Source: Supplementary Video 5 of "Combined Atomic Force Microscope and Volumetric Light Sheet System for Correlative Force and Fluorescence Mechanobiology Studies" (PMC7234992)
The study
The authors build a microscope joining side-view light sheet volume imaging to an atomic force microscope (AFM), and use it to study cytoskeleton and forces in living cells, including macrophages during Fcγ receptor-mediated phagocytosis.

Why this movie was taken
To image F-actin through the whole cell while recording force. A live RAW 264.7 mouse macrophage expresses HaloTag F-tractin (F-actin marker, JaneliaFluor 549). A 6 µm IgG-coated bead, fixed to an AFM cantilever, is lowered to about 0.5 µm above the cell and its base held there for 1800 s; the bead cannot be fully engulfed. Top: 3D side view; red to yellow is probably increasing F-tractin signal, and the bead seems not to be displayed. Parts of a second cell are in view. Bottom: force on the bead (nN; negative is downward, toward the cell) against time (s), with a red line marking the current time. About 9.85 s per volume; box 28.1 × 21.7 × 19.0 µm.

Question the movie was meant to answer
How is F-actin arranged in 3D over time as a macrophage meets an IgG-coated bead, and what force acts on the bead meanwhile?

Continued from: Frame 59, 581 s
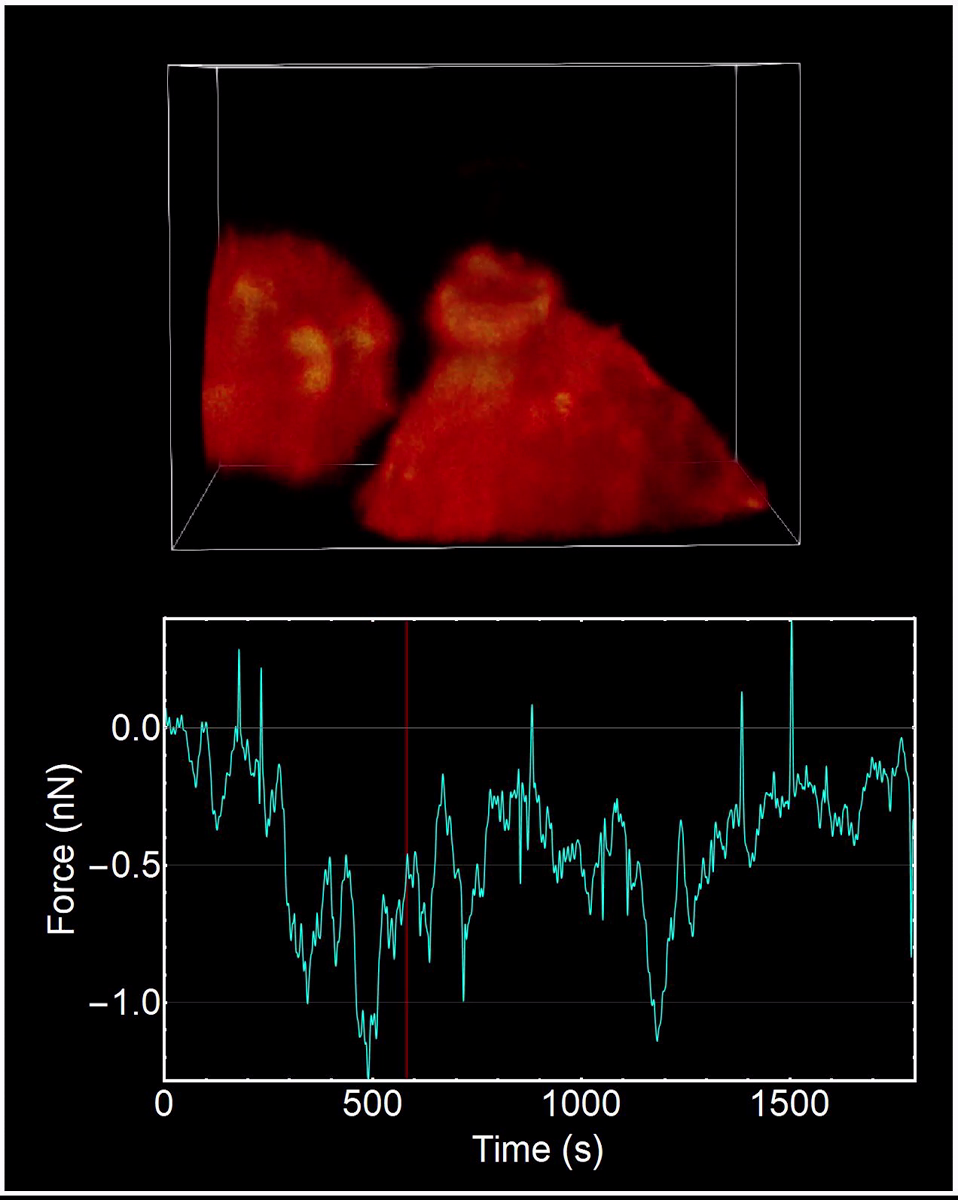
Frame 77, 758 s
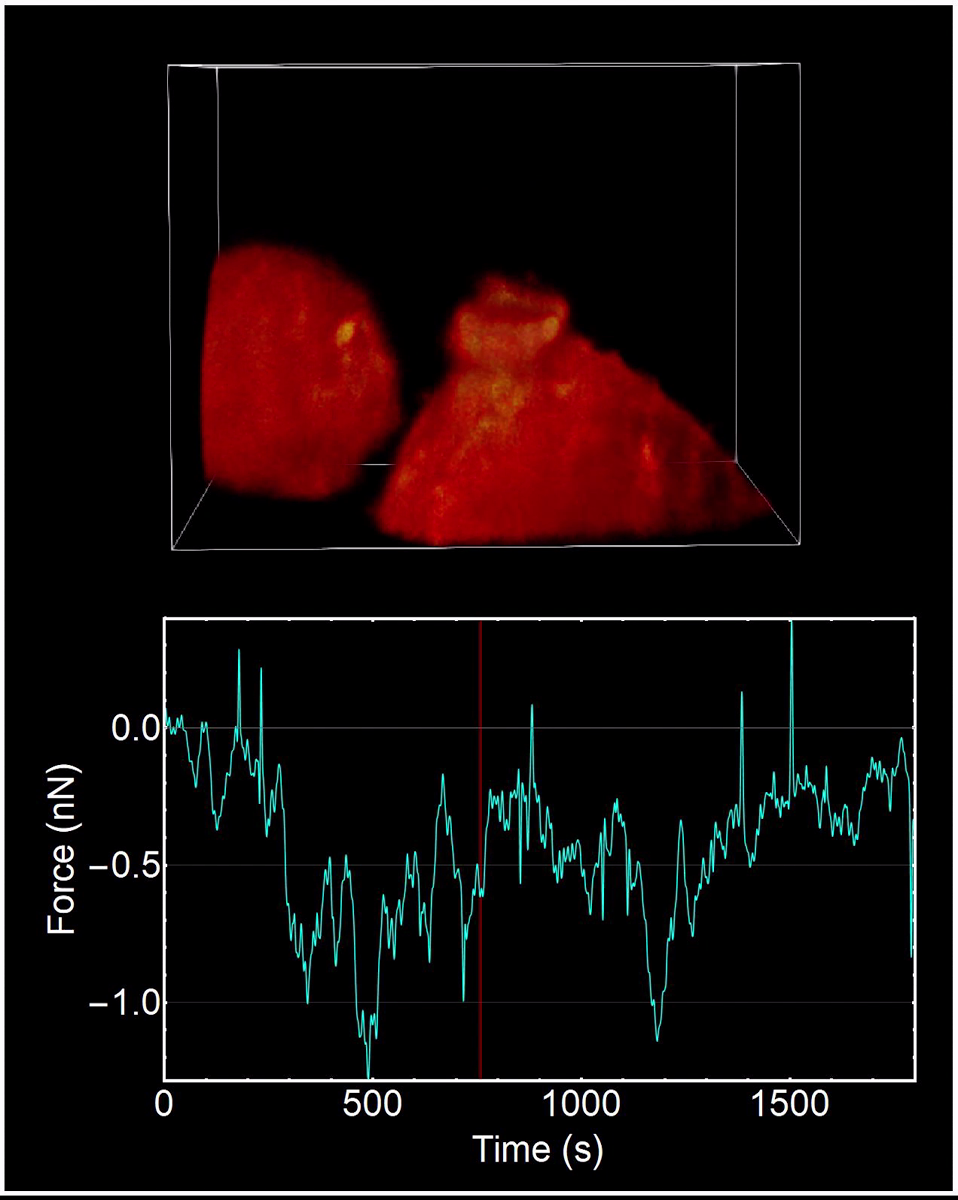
The macrophage keeps hold of the bead but pulls in short bouts. Force deepens to about −0.85 nN near 637 s, collapses to about −0.2 nN by 668 s, plunges to nearly −1.0 nN near 718 s, then recovers to about −0.6 nN by 758 s. The cup survives each swing, so load is probably being lost through bond slippage or cortical relaxation and rebuilt without a new cup.

The cup becomes slightly narrower and shallower, with a more ragged rim, perhaps because its edge is remodelling without being able to close. A compact F-actin focus appears on the flank near the foot at 620–640 s. A streak then reaches down from the neck at 670 s, when pull is weakest, and fades by 690 s. Denser patches return below the neck by 719 s, at the peak of the strong pull, and last to 758 s as it eases. Flank F-actin therefore accompanies both the weakest and the strongest pull, so it does not track force.

The neighbour sinks too, by roughly two-thirds as much as the cup, so most of the continuing descent is still probably shared drift. Its small spike toward this cell retracts by 729 s.

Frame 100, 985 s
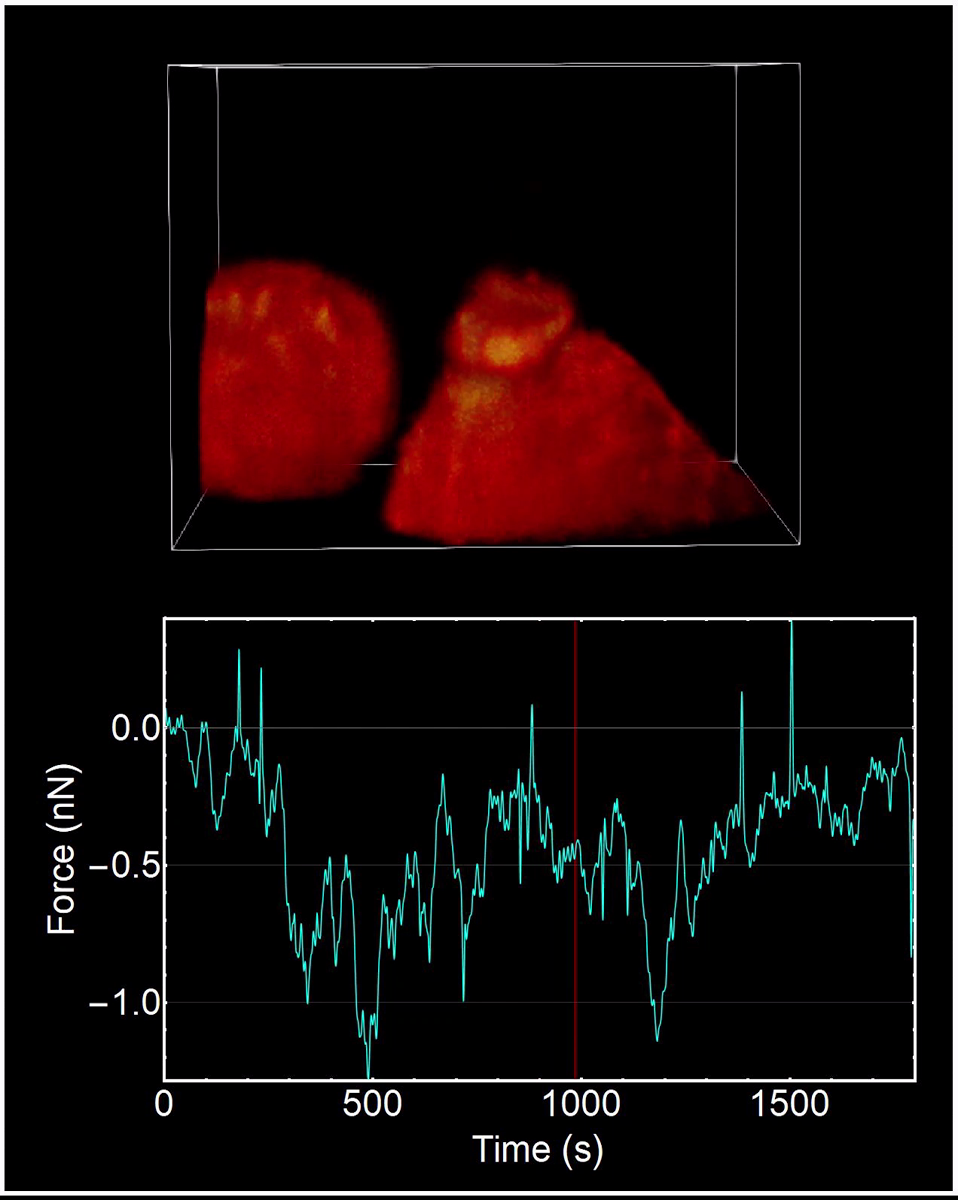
The macrophage settles into weaker, steadier pulling while concentrating F-actin in the lower part of its cup. Force eases to about −0.25 nN by roughly 790 s and hovers there, apart from brief spikes in both directions, then creeps back to about −0.5 nN by 945–985 s. The cup is intact on either side of the upward spike near 880 s, so that was no lasting detachment.

From about 850 s, F-tractin builds into a focus low in the cup wall, brightest at about 965–985 s and distinct from the persistent neck patch. When macrophages swallow large IgG beads, actin clears from the cup base as the rim advances; when that clearance is blocked by inhibiting PI3-kinase, shallow stalled cups keep Rac/Cdc42 activity and actin at their base (PMC4634337). A similar failure to switch off assembly may act here at a bead that cannot be internalised, though the movie does not report it. The focus grows over the slow return of pull, but this does not prove it generates force. Flank patches come and go from 798 to 876 s, and a longer streak appears at 945 s, so this link remains transient.

The cup stops sinking and the neighbour's base steadies too, as expected if a shared drift has ended; the neighbour's slightly lower top is probably its own shape change. Its protrusion toward this cell at 798 s is gone by 837 s.

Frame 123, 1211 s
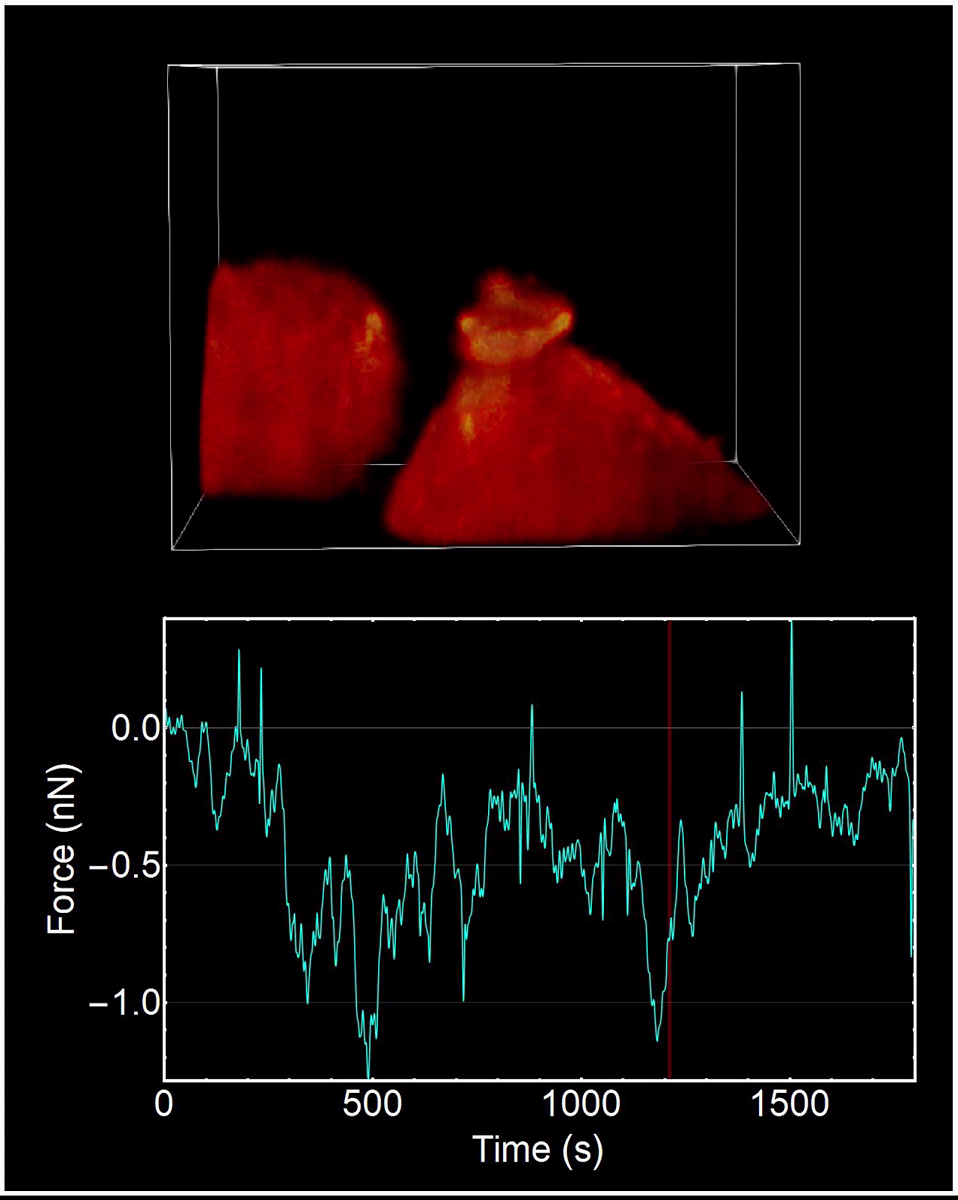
The macrophage reorganises its cup's F-actin, then mounts its second-strongest pull. The low focus I noted at 985 s was not lasting: it dims by 1024 s, partly returns at 1063 s, and by 1093–1132 s gives way to a continuous F-tractin-rich band around the near wall, brightest at its two sides. Force is only about −0.3 nN near 1085 s and −0.5 nN at 1135 s; the main plunge follows, reaching roughly −1.1 nN near 1183 s before easing to −0.7 nN by 1211 s. The change before the pull looks like redistribution of cup actin rather than net build-up. A continuous band might couple receptors to contraction more evenly, but that is a guess, and because the band persists as force falls, it cannot by itself set tension.

The shoulder beside the cup slopes away, leaving the cup more prominent. F-tractin extends down from the neck at 1172–1211 s, around the peak and early relaxation, consistent with a load-bearing cortex, although similar streaks also appeared during weak pulling. The neighbour's shifting patches again suggest independent ruffling.

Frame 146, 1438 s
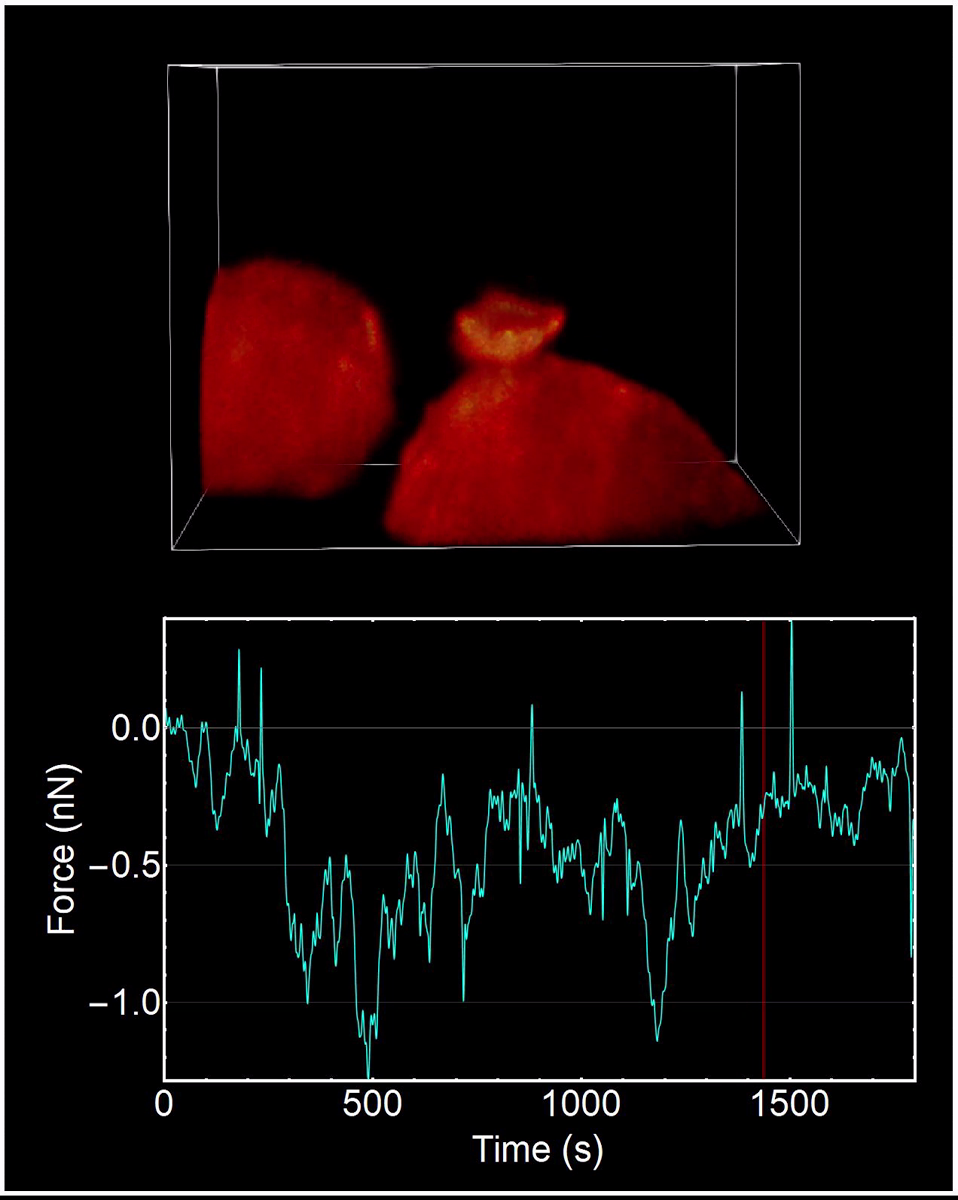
The macrophage winds down its second big pull while keeping its cup on the bead. Force rebounds to about −0.35 nN near 1240 s, dips again to roughly −0.75 nN near 1268 s, then eases slowly to about −0.3 nN by 1370 s. The fast rebound fits bond slippage, and the slower easing fits falling cortical tension, though neither is measured directly. The cup is intact on both sides of the upward spike near 1385 s, and pull briefly returns to −0.5 nN afterward, so the grip survives.

As tension falls, the cell body loses its conical profile: the shoulder fills out from about 1329 s and both flanks are rounded by 1438 s. This fits a cortex relaxing after load, but only loosely, because the body had become conical before strong pulling began and its flank has also rounded at times in between. The flank streak below the neck disappears by 1251 s, but the neck patch persists. In the cup, F-tractin fades from the wall's two sides and stays strongest low in the near wall, while the far rim drops by about 0.7 µm, suggesting continued actin turnover without closure.

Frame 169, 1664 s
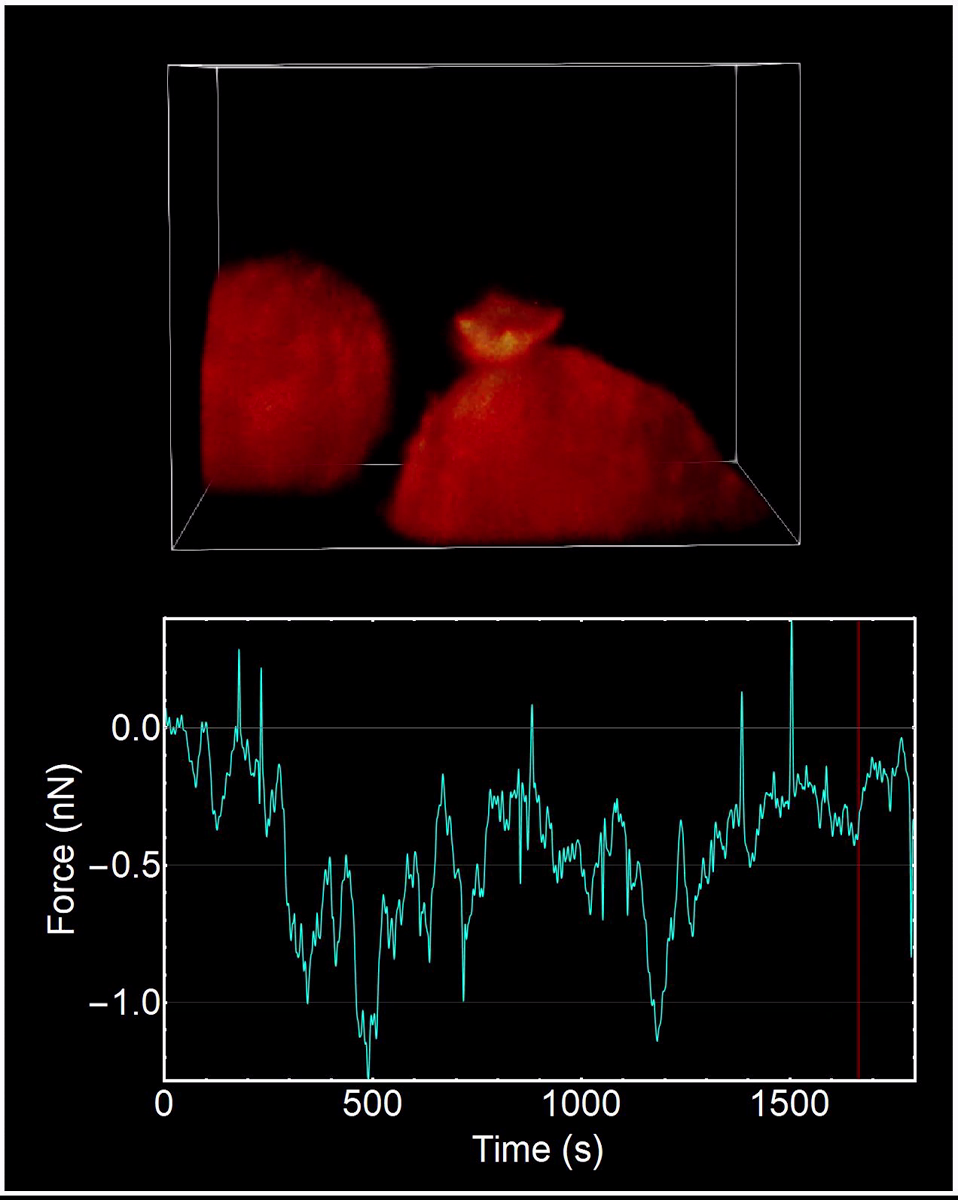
The macrophage settles into a weak, steady hold: it keeps a stalled cup around the bead without mounting another strong pull. Force eases to about −0.2 nN by roughly 1460 s and hovers there, then creeps back to about −0.4 nN by 1664 s. The upward spike near 1505 s runs off the plot, yet the cup is intact on either side and pull resumes at once, so this was probably a brief disturbance rather than lasting detachment.

The cup barely changes in width or height, and F-tractin stays concentrated low in its near wall. Dense cup actin at such low force again separates scaffold from tension; continued receptor signalling probably sustains it through turnover. The neck patch persists, somewhat weaker, and the body stays rounded, as expected under low load.

Elsewhere, F-actin flares along the flank at 1516 and 1585 s. A compact focus near the base appears by 1585 s, peaks at 1625 s and is gone by 1664 s, perhaps a podosome or actin on an endocytic vesicle, with no clear link to force.

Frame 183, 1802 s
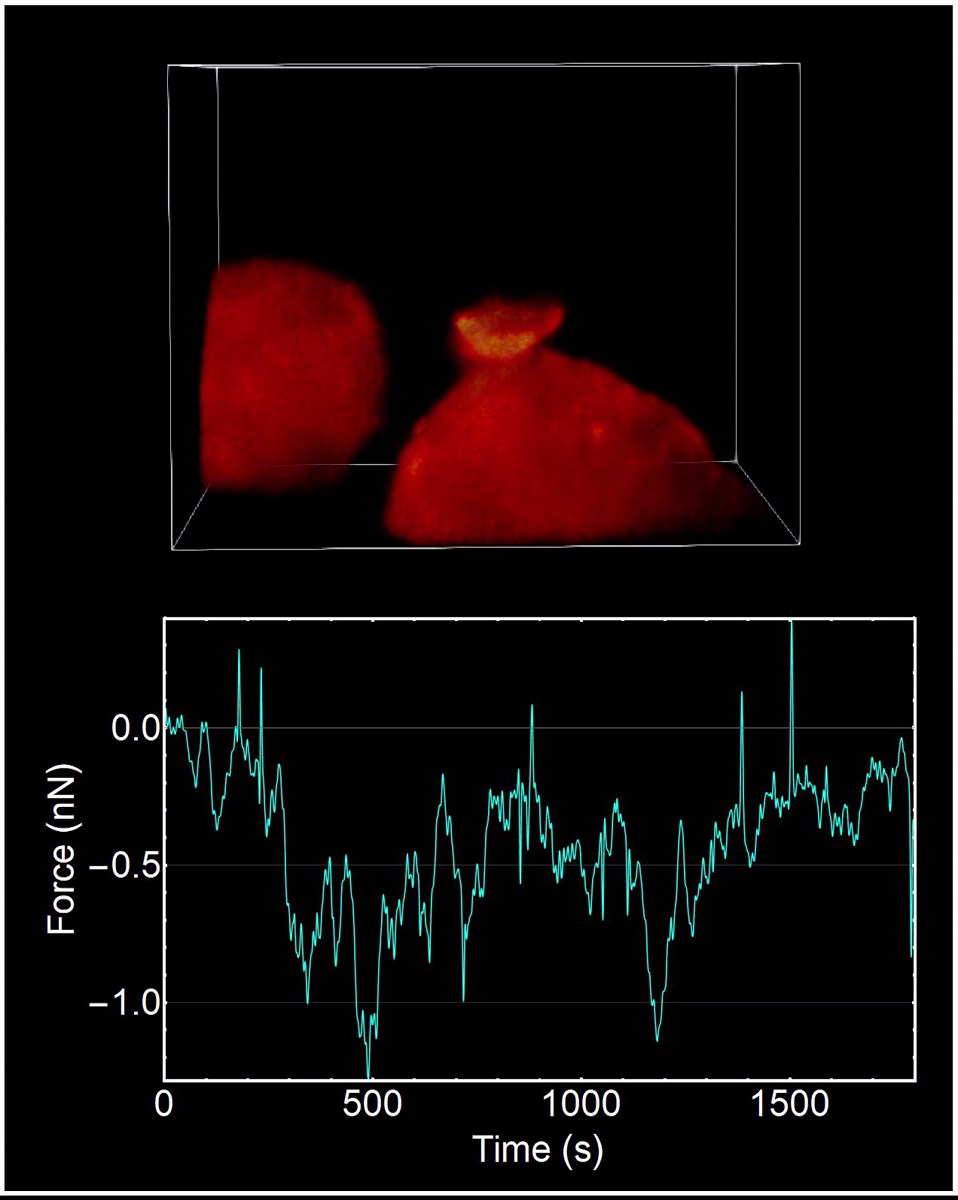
The macrophage ends the hold with its cup still open and its pull nearly spent, until an abrupt final load. Force eases from −0.4 to about −0.15 nN by 1700 s and nears zero around 1770 s, then drops to roughly −0.85 nN near 1790 s and rebounds to about −0.35 nN at the end of the record. Such a brief, partly reversed dip resembles earlier isolated downward spikes, and the cup does not rise with it, so a short contraction or a disturbance fits better than sustained cantilever withdrawal, although an early lever movement cannot be excluded. The bead was probably still bound; the cup shows no obvious rupture at 1802 s.

F-tractin evens into a band along the near cup wall while the far rim flattens slightly, so actin is still remodelling without closure. The long-lived neck patch extends down the flank at 1713–1753 s, with a streak nearer the foot, but largely fades by 1782 s. Thus even this link appears remodelled while the cup scaffold endures: F-actin builds and holds the cup, but its abundance does not predict moment-to-moment pull.

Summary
The RAW 264.7 macrophage recognises the IgG-coated bead, builds an F-actin cup against it and pulls. In macrophages generally, clustered Fcγ receptors trigger Arp2/3-driven branching, while myosin or actin flow supplies traction; neither is labelled here. Early on, the cell ruffles at its base (30–49 s) and makes weak pulls (75–130 s). An F-tractin-rich knob about 2 µm wide at 158 s spreads into a hollow collar of 5–5.5 µm by 197 s, and its far rim rises from about 236 s. Strong pulling starts only after about 280 s and comes in bouts: −1.0 nN at 345 s, −1.3 nN near 490 s, −1.0 nN near 718 s and −1.1 nN near 1183 s. The cup survives every release, probably through partial bond slippage or cortical relaxation. After 1240 s pulling weakens, and the cup stays open and flatter-rimmed to 1802 s. A brief −0.85 nN load near 1790 s partly reverses before the record ends. The cup's sinking, mostly from about 450 to 760 s, is largely shared by the neighbour, so most of it is probably sample or image drift.

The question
Partly answered. F-actin first lies in a patchy cortex (20–49 s; the 10 s volume is blurred), then forms a rimmed, roughly bead-wide cup (345 s). It later thickens in the cup wall and neck (581 s), bands the near wall with streaks below (1211 s), and remains in an open, unclosed cup (1802 s). The net force is mostly a fluctuating downward pull, typically a few tenths of a nanonewton and peaking near 1.3 nN; in other work, RAW macrophages pulled with about 3 nN in total at the cup base on soft IgG-coated targets (PMC8585483). The movie does not show what generates that force: the bead, receptors and myosin are not displayed, the far side is poorly seen, and there is no bead lacking IgG. Drift, clipping at the box floor and a slow loss of bright texture in both cells, probably partly bleaching, limit readings of the base and of late intensities.

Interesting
1. Cup actin and force are only loosely coupled. The bead-wide collar precedes strong pulling by about 90 s, and after slow trends are removed, cup brightness shows no clear correlation with force. Over longer times they may be related: in a companion top view, probably of the same cell, contact actin is brightest at about 550–620 s, soon after the strongest pull, and dimmer during the weak late hold. Actin may be a scaffold while myosin or bond turnover sets tension. Fairly confident of the short-term mismatch, unsure of its cause. Test: image myosin II and inhibit it, then Arp2/3, during recording.

2. F-actin stays dense low in the near cup wall from about 850 s, apart from brief reorganisation, although actin clears from the base of an advancing cup around large beads and persists in stalled cups when PI3-kinase is inhibited and Rac/Cdc42 stay active (PMC4634337). Stalled engulfment may likewise sustain signalling. Moderately confident. Test: compare free and tethered beads using PI(3,4,5)P3, Syk and active-Rac reporters, plus F-tractin photobleaching.

3. The companion top view resolves contact actin into discrete streaks and foci that rearrange throughout the hold, whereas the side view shows a smoother wall. They may be podosome-like actin adhesions, which other work describes at the cup base and rim on IgG targets (PMC13142426, PMC8585483). Moderate confidence in the foci, low in their identity. Test: image F-actin with vinculin and myosin 1e/1f in the contact face while recording force.

